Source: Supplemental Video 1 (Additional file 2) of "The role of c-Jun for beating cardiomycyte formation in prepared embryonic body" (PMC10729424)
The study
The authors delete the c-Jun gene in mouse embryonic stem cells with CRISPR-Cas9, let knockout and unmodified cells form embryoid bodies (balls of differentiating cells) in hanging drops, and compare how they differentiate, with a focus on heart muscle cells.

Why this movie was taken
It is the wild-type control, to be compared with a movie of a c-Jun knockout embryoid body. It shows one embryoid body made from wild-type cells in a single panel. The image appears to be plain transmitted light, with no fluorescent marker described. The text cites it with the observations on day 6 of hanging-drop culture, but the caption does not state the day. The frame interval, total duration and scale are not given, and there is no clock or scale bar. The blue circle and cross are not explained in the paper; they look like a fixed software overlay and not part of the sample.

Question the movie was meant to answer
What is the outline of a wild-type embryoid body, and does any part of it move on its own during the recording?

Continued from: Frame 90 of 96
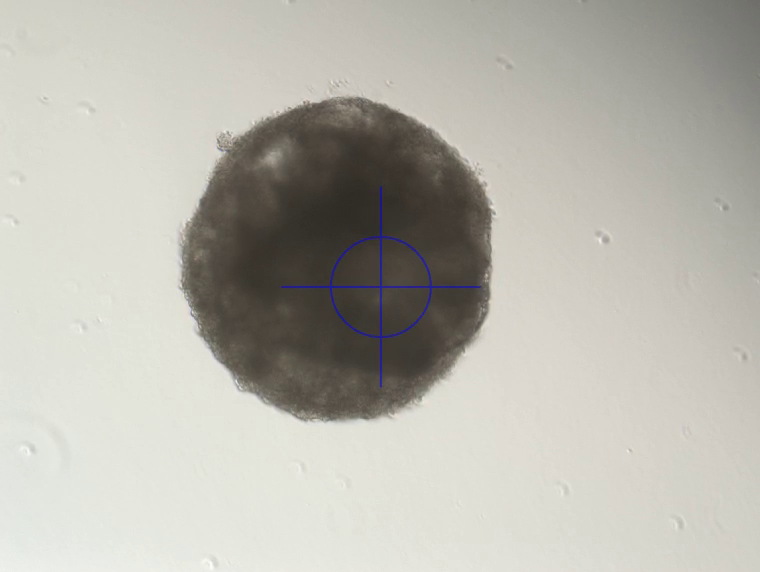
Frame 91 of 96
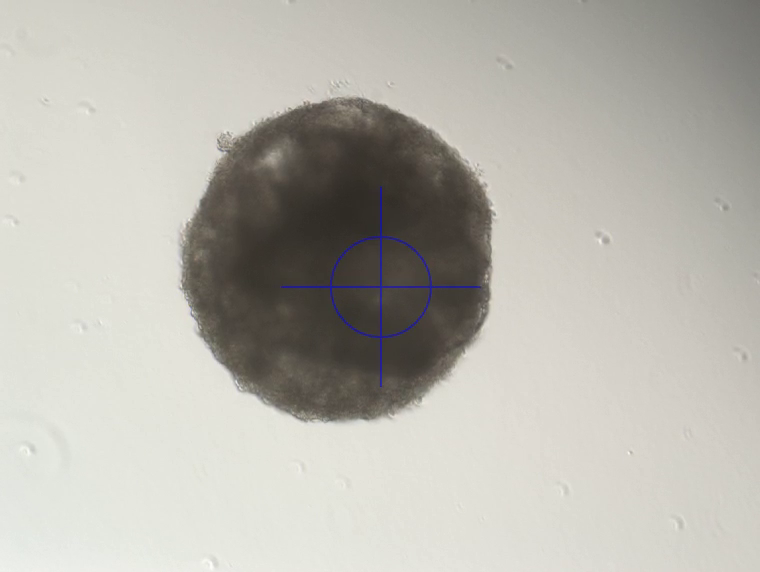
The embryoid body swings away from its clump-bearing end from frame 90 to 91, by about 0.2% of its diameter, with core, rim and clump moving together. The brightest pale patch, the clump and the surface cells along the flattened side keep their spacing.

The rim gives one further check. Living tissue barely changes volume over the time of a beat, so a patch of cardiomyocytes that shortened would have to thicken, making neighbouring tissue bulge or dimple. The outline is carried along but shows neither, which argues against a strong twitch near the visible edge at this moment. A patch facing toward or away from the viewer could thicken along the line of sight with less effect on the outline, so weak or hidden activity, and cardiomyocytes at rest, remain possible.

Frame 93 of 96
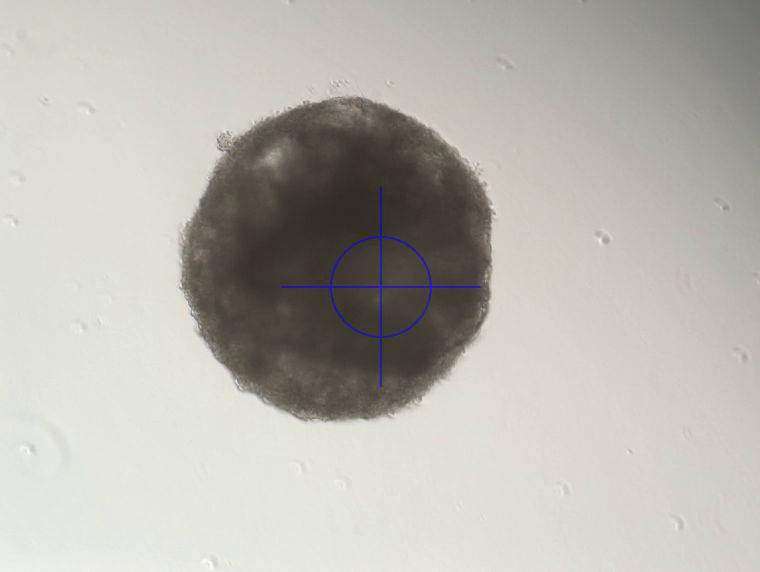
The embryoid body drifts a little farther at frame 92 and then jerks back toward its clump-bearing end at frame 93, by almost 0.3% of its diameter. It does so without changing shape: the brightest pale patch, the attached clump and the surface cells along the flattened side keep their spacing in all three frames. Specks in the medium make the same jump, several of them a larger one.

The movement therefore needs no contractile cells, and visible beating needs more than contractile cells. In other embryoid bodies, some early cardiomyocytes fire spontaneously, driven by pacemaker currents and calcium release, and gap junctions must carry that signal through enough neighbours to move the tissue together. A missing pacemaker, poor coupling or too few sarcomeres would each leave the shape as steady as it is here. The frames cannot say which step is absent, or whether cardiomyocytes have formed at all.

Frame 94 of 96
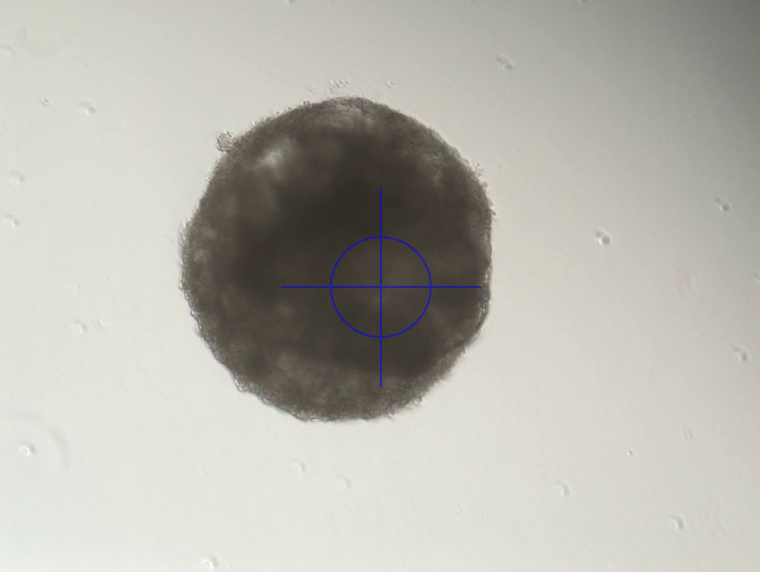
The embryoid body rocks back as one piece from frame 93 to 94, away from its clump-bearing end by a little over 0.1% of its diameter. The brightest pale patch, the attached cell clump and the small surface cells keep their spacing, so the rocking moves the tissue without deforming it.

If this body is resting unattached, as hanging-drop bodies usually are before plating, a strong beat on one side could rock the whole aggregate, as beats do in the day 6 knockout companion. Rocking alone therefore does not rule out a forceful deep beat. The medium argues against it: specks far from the body shift the same way and in several cases farther, whereas flow stirred by a beat should weaken with distance. An outside disturbance of fluid or dish explains both. Weak, resting or immature cardiomyocytes remain possible.

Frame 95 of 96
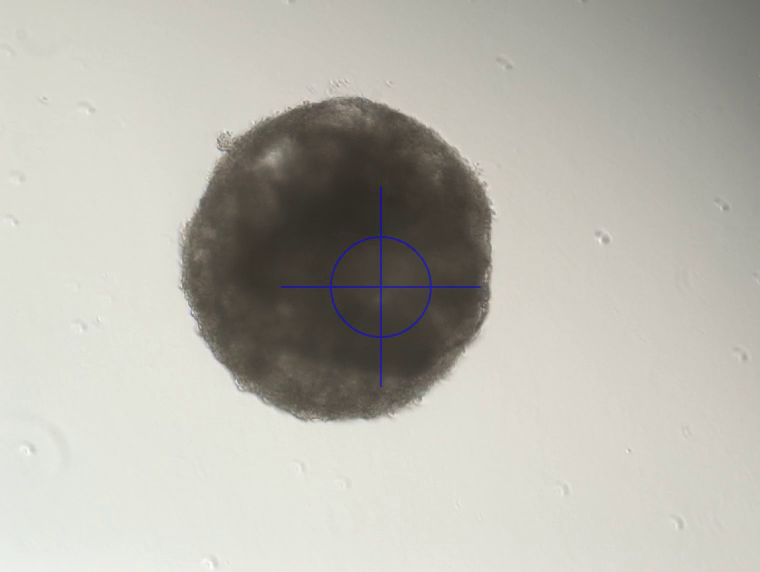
The embryoid body shifts slightly toward its clump-bearing end from frame 94 to 95, by about 0.1% of its diameter, and keeps its shape. The brightest pale patch, the attached cell clump and the flattened side move together, with no local shortening.

Fine specks in the medium shift in that same direction, several of them well beyond the body's own step, and those far from the body move as much as any near its rim. The fluid is therefore swaying and probably carries the loosely held body with it. A beating patch should stir fluid most strongly beside itself, so cardiomyocyte contraction is not needed to explain the movement. A few other specks do not move at all and probably lie outside the swaying fluid, on the dish or in the light path. Weak, resting or immature cardiomyocytes remain possible.

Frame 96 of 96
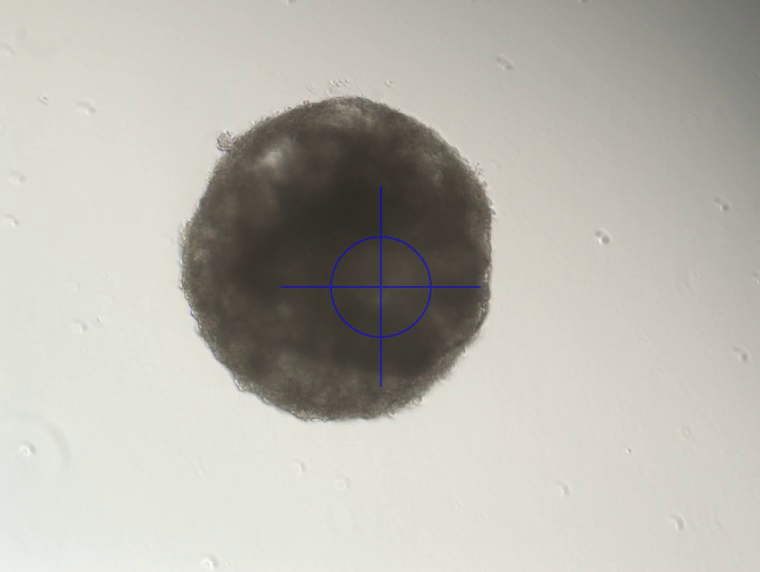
The embryoid body ends the recording with its shape unchanged, and it hardly moves from frame 95 to 96. The brightest pale patch, the attached cell clump and the surface cells along the flattened side keep their spacing.

Taken together, the recording shows a compact, nearly round wild-type body with one flattened side and no local contraction. It was still until frame 75 and then jerked irregularly back and forth as one piece, together with the surrounding fluid, which points to an outside disturbance more than to its own activity. Cell adhesion and cortical tension probably hold its shape, while any cardiomyocytes present produce too little coordinated force, or contract too rarely or too deep, to show. If this is day 6, immature cardiac precursors are a plausible explanation, but transmitted light cannot identify them. In this study's knockout movie a bulge does beat, so the wild-type body serves as a still, unbulged reference. What c-Jun does for beating needs many bodies of each genotype, later stages and cardiac markers.

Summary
Wild-type mouse embryonic stem cells have built one compact embryoid body. Adhesion between cells, mainly through E-cadherin in other embryoid bodies, and cortical tension probably hold it together. In such bodies some mesoderm becomes cardiomyocytes, which can beat once sarcomeres, calcium cycling, pacemaking and gap-junction coupling work together; this movie identifies none of these.

The body is nearly round, with one flattened side, a finely bumpy rim, a dark core, paler patches and a small clump of cells at its edge. From frame 1 to 75 it stays still, while fine specks in the medium drift slowly. From frame 76 to 96 it jerks irregularly back and forth as one piece, by up to about 0.3% of its diameter per frame, with a trace of rotation. Floating specks move the same way, several of them farther. No patch shortens and recovers, and I see no growth, blebbing or new shedding. Real times are unknown.

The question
The movie answers the outline part clearly: the same compact, nearly circular body with one flattened side persists from start to end. For movement, the whole body shifts late in the recording, but no part of it moves on its own. The sharing of the motion with distant specks, the lack of deformation and the irregular reversals all point to a disturbance of the drop, dish or stage. Frames 1 to 75 are therefore the best test for beating. In the study's four companion movies, made with c-Jun knockout cells or mixtures containing them, bodies move rhythmically about every 10 to 17 frames. If the frame rate is the same, the still stretch would span at least four such cycles, so sustained strong beating near the visible surface is unlikely. Rare, weak or deep contractions remain possible. Stillness does not show that cardiomyocytes are absent, and one control body cannot show what c-Jun does.

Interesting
First, the jerking after frame 76 could be misread as the onset of beating. I am confident that it is a shared, rigid movement, and fairly confident that it comes from outside. The day 6 knockout companion also shows abrupt whole-body jerks in its last frames, so handling near the end of a recording is a reasonable guess. Filming tracer beads in a drop with and without a body, at a known frame rate, would test this.

Second, the wild-type body is still and unbulged, whereas the knockout body has a bulge that beats. The difference is clear in these movies, but chance variation between bodies, age or plane of view could explain it. Scoring many bodies of each genotype on the same day, with calcium imaging and cardiac troponin staining, would show whether losing c-Jun really favours beating.

Third, fine specks drift between frames 1 and 75 by up to about 3% of the body's diameter, in differing directions, while the body stays put. Slow convection is probable, because the drift is steady; nothing links it to contraction. Tracking beads at several depths would separate circulation from diffusion.

Fourth, paler patches lie near the rim, around a dark core, and the flattened side never rounds up. The patches could be early cavities or looser tissue, and thickness, perhaps with dying cells, darkens the core. The flat side could mean solid-like tissue, past contact with a surface, or a short recording. The patterns are certain, the causes are not. Sections stained for cleaved caspase-3, laminin and GATA4 or GATA6, with hours-long imaging, would help.

